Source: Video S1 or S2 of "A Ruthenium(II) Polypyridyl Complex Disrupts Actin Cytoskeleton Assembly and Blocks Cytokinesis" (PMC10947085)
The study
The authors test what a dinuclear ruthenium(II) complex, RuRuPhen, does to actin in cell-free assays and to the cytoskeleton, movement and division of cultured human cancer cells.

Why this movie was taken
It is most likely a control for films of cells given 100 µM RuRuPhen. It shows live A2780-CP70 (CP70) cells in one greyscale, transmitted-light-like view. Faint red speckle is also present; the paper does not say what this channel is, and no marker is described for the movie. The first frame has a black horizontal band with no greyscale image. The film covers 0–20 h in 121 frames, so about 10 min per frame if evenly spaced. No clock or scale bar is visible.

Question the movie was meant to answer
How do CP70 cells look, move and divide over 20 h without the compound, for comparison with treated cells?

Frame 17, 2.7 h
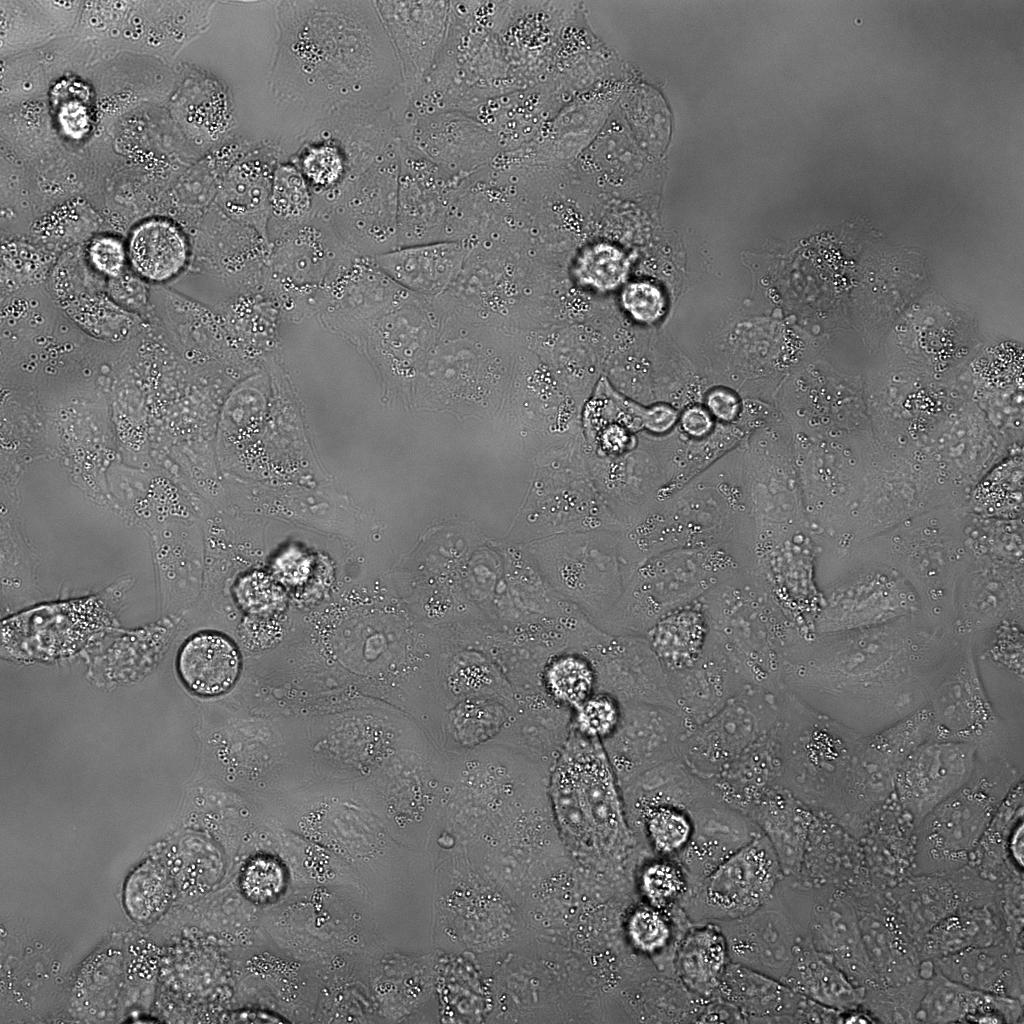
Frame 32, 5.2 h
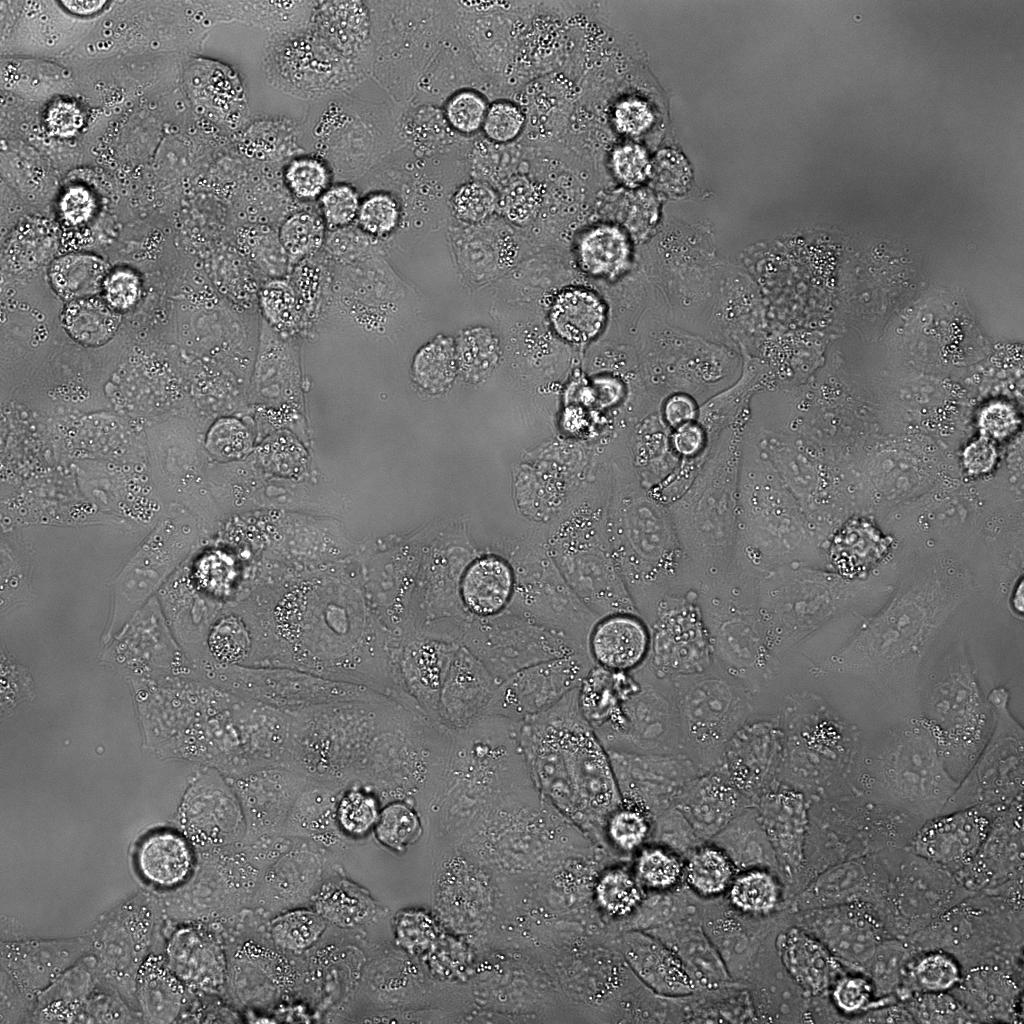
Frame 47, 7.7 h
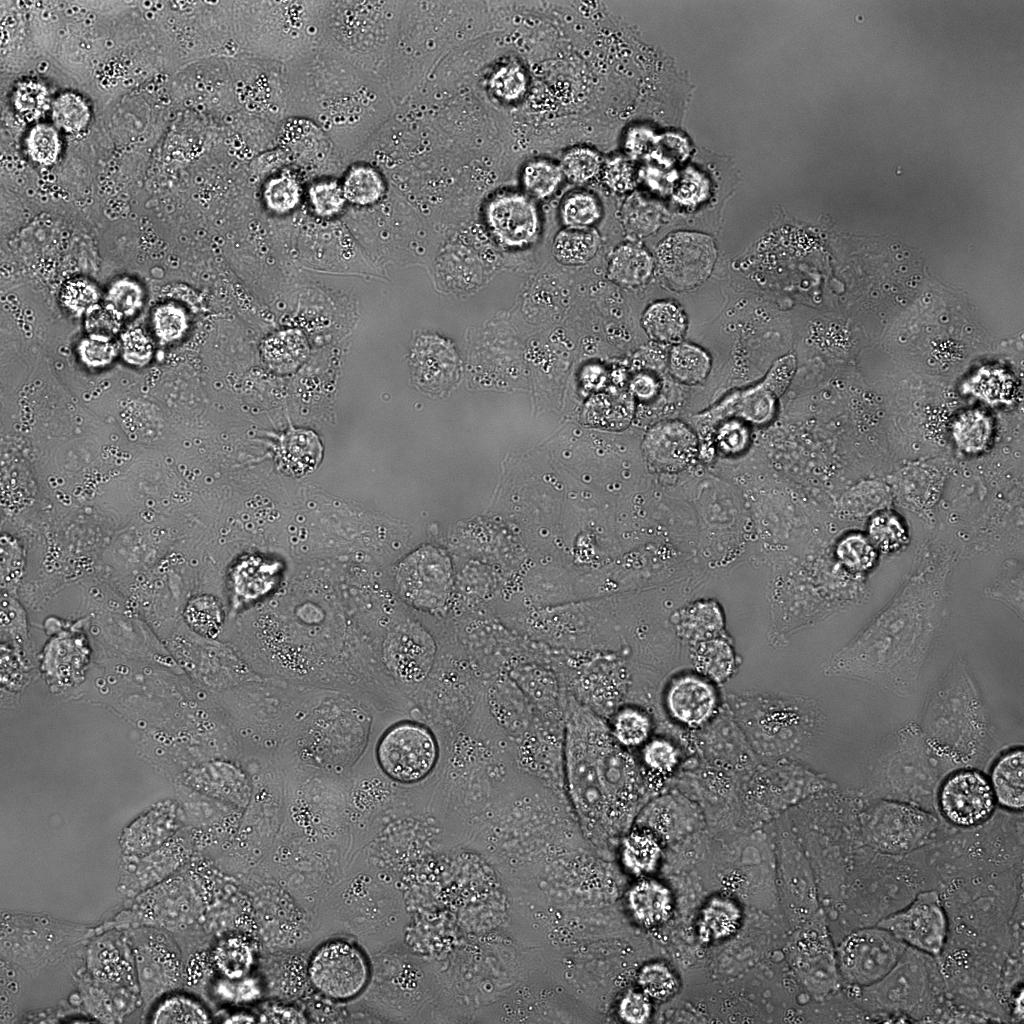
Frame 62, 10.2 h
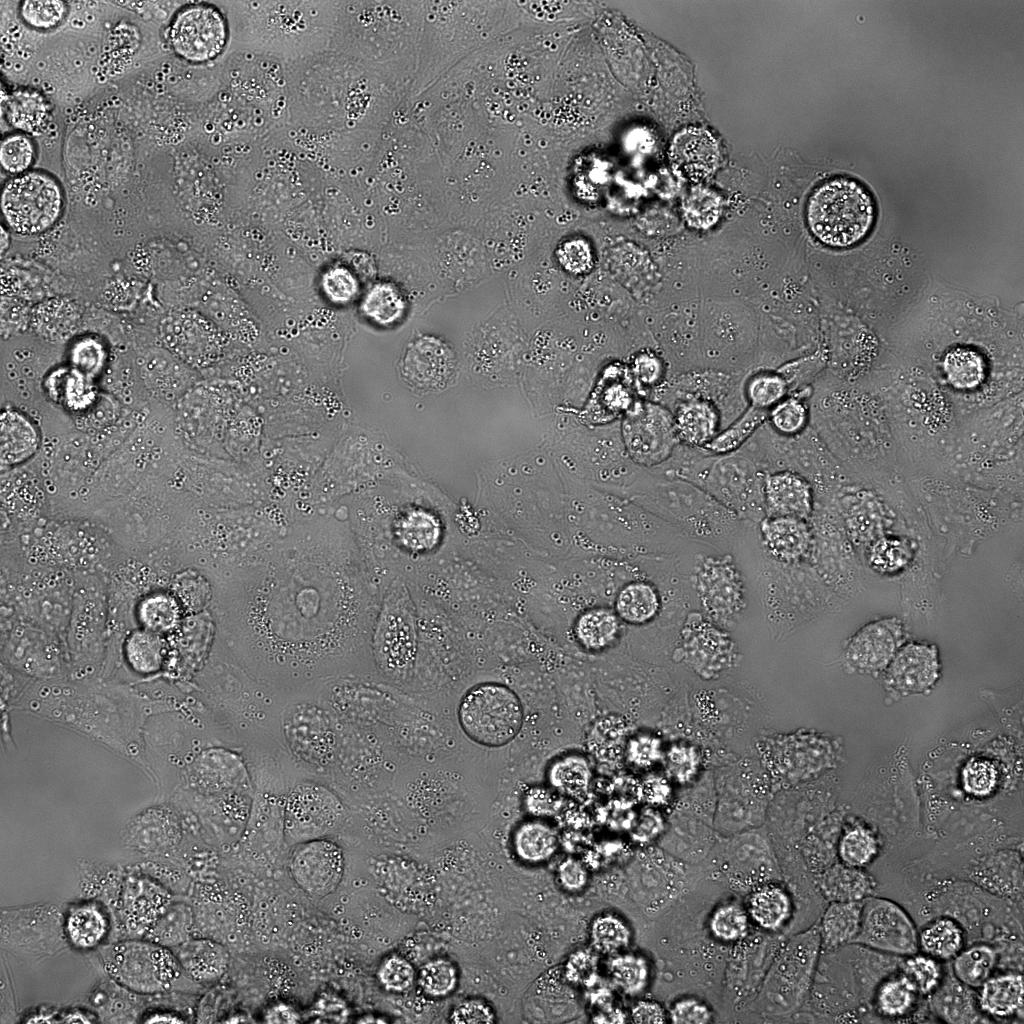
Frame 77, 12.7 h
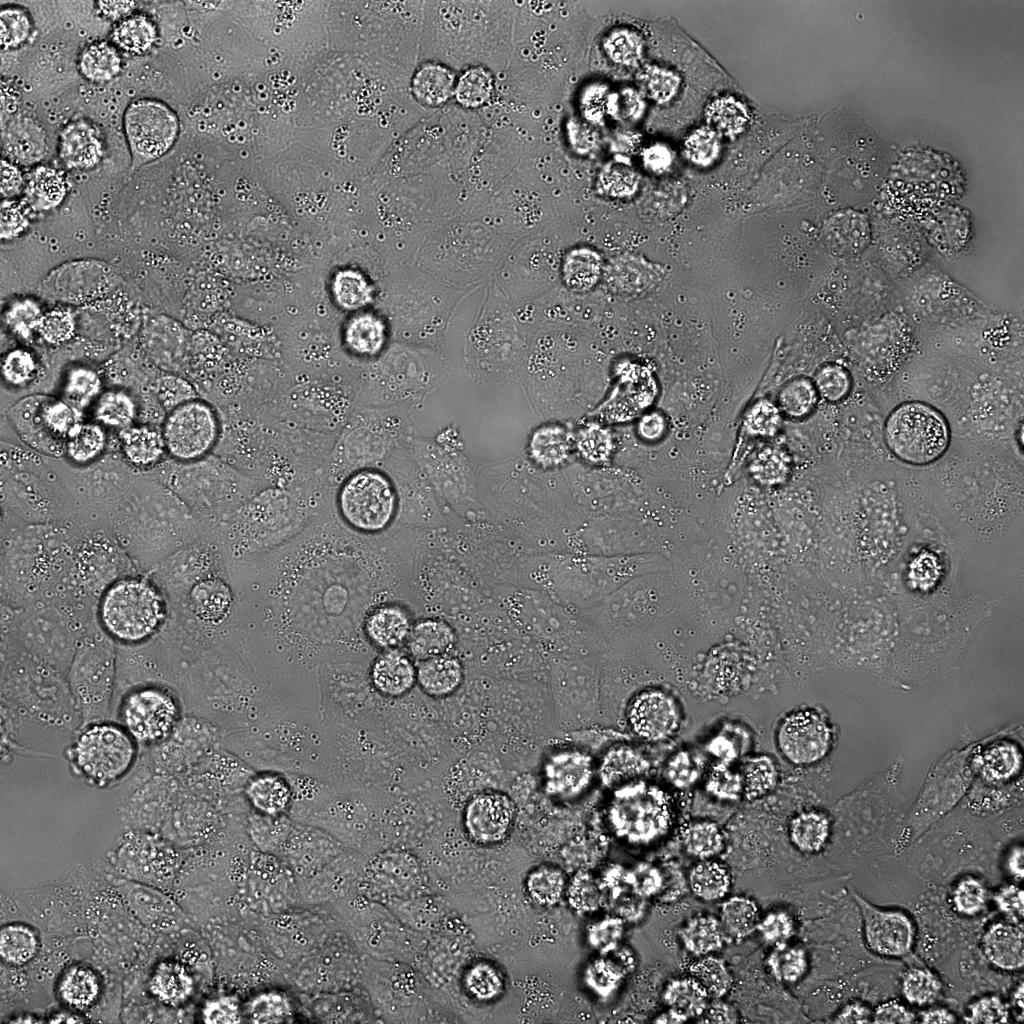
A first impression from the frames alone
Giant binucleate cell breaks into lobes, seems to draw back into one sphere, then becomes lobed again. Seen: a long flat cell with two nucleus-like ovals lies under perched round cells from about 1.7 to 8.0 h. It becomes one giant sphere by 8.3-8.5 h, a lobed mass at 9.7-10.2 h, a single large bright sphere at 10.8-13.0 h, and loses that outline by 13.7 h. Known: tetraploid cells often divide multipolarly, and furrows that cannot complete can regress. Inference: a polyploid cell attempted multipolar cleavage and its furrows regressed. Less ordinary options are that the cell absorbed round cells perched on it, or that lobes re-fused. Part of the 10.2 h mass is gathered neighbours, so the re-coalescence itself needs proof. Such a cell could renew genome diversity in a drug-resistant line, or could simply die.

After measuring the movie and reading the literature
Giant two-nucleus cell splits, then rejoins
In a film of probably untreated ovarian cancer cells, one unusually large cell that seems to hold two nuclei rounded up, split into three and then more lobes, and within about 50 minutes appeared to pull back into one smaller ball that had not flattened again when it was last clearly seen.

What cannot be tested comes first: the film has no chromosome, spindle or membrane label, one focal plane and about 10 min between frames. Ploidy, spindle poles and whether lobes ever sealed off are therefore unknown. What follows is one cell.

The cell is flat for about seven hours, with two nucleus-like ovals inside one outline. At frame 50 its ends retract and at frame 51 (8.3 h) it is a sphere at the same spot, with a radius of 40-41 px. Of 37 large round-cell tracks in the film, only this one reaches 36 px; the others reach at most 32 px.

After about 80 min as a sphere it shows, at frame 59, three large, similar lobes meeting at one point. At frames 60-62 there are more, smaller, quickly changing lobes. At frame 63 two large lobes are joined by a broad neck, and at frame 64 one sphere lies between where those lobes were. The rejoining that the first reader could not prove is thus visible at full frame rate. Drift and focus do not explain it. Small bright neighbours number about five or six before and after, and the new sphere is smaller, so absorption is unlikely.

Several results count against a clean story. Apparent volume is about 60-65% at frame 64 and 40% by frame 68, so some lobes may have been lost. From frame 66 the sphere is no larger than other round cells, so its identity then rests on position. Long rounding is not special: two other cells stay round and undivided for over an hour and a half. The ball becomes compact, does not flatten while visible and is covered after about 13 h; the claimed second lobing is unclear.

The best reading is failed multi-way cytokinesis of a probably polyploid cell, with furrows regressing and perhaps death following. Mitotic death blebbing is the main rival; the smooth three-way split at frame 59 argues against blebbing alone.

A second large cell in the same film lobes and leaves one large spread cell with a small attached body. In the other three films, 8 of 8 large cells that could be followed through division split in two without rejoining, though none was seen to be binucleate.

The source paper uses the films for delayed abscission and, in what I read, does not mention this. The behaviour is in print: an asbestos-treated multinucleated lung cancer cell divided into four that fused back into one, and binucleate cells often divide multipolarly. This is one more example of a known kind.

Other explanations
1. Mitotic death blebbing with no true cleavage, about 18%. For: multi-lobed frames 60-62, later shrinkage, no re-spreading. Against: frame 59 has three smooth, large, similar lobes. Failed cleavage may also lead to blebbing.
2. Lobes fully separated, then re-fused, about 5%. For: lobes look round at frame 60. Against: they stay packed and a broad neck is seen at 63; cannot be judged at 10-min sampling.
3. A different round cell drifted onto or rounded up at the site, about 5%. For: loose round cells of up to 32 px radius exist in this film, and the sphere is 30-31 px from frame 68. Against: 35-36 px at frame 64 and its place between the two lobes of frame 63. A flat neighbour that rounds up just left of it at 65-68 is separately visible.
4. It absorbed the small round cells on it, about 2%. Against: neighbour count about unchanged; final sphere smaller.
5. Focus, drift or splicing artefact, <1%.

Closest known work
PMC4891019 (passages opened; figure not viewed): nearest. Fig. 3C legend: a multinucleated LC-HK2 lung cancer cell entered multipolar mitosis, divided into 4 daughters that fused before the beginning of cytokinesis into one multinucleated cell; 3E-F give 3 daughters with partial fusion. Same: multi-way split, then back to one cell. Left as new: probably untreated CP70 cell, more and smaller lobes, and a ball that shrinks and is not seen to re-spread.
PMC6721694 (passages opened): polyploid cells from failed cytokinesis or fusion often divide multipolarly; cites 97% of binuclear HeLa cells forming tri- or tetrapolar spindles.
PMC3208627 (passages opened): multipolar mitosis in 90% of binucleate HeLa cells.
PMC9957731 (passages opened): multipolar and restitution endomitosis in ovarian giant cancer cells.
PMC3071733, PMC5355243, PMC13325660: abstract openings only.

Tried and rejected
Absorption of perched cells: rejected on neighbour count and smaller final sphere. Replacement by another cell: unlikely on size at frame 64, but size does not help after frame 66. Long rounding as a special sign of this cell: dropped, two other cells stay round undivided. Drift or focus artefact: rejected. The pale cell left of the sphere at frames 65-68 as a shed lobe: looks like a flat neighbour rounding and dividing, not proved. First ring search printed nothing and was redone. Ring hits >=36 px in other movies scored <=1.44 and did not pass the 1.7 cut (this cell: 1.7-2.5).

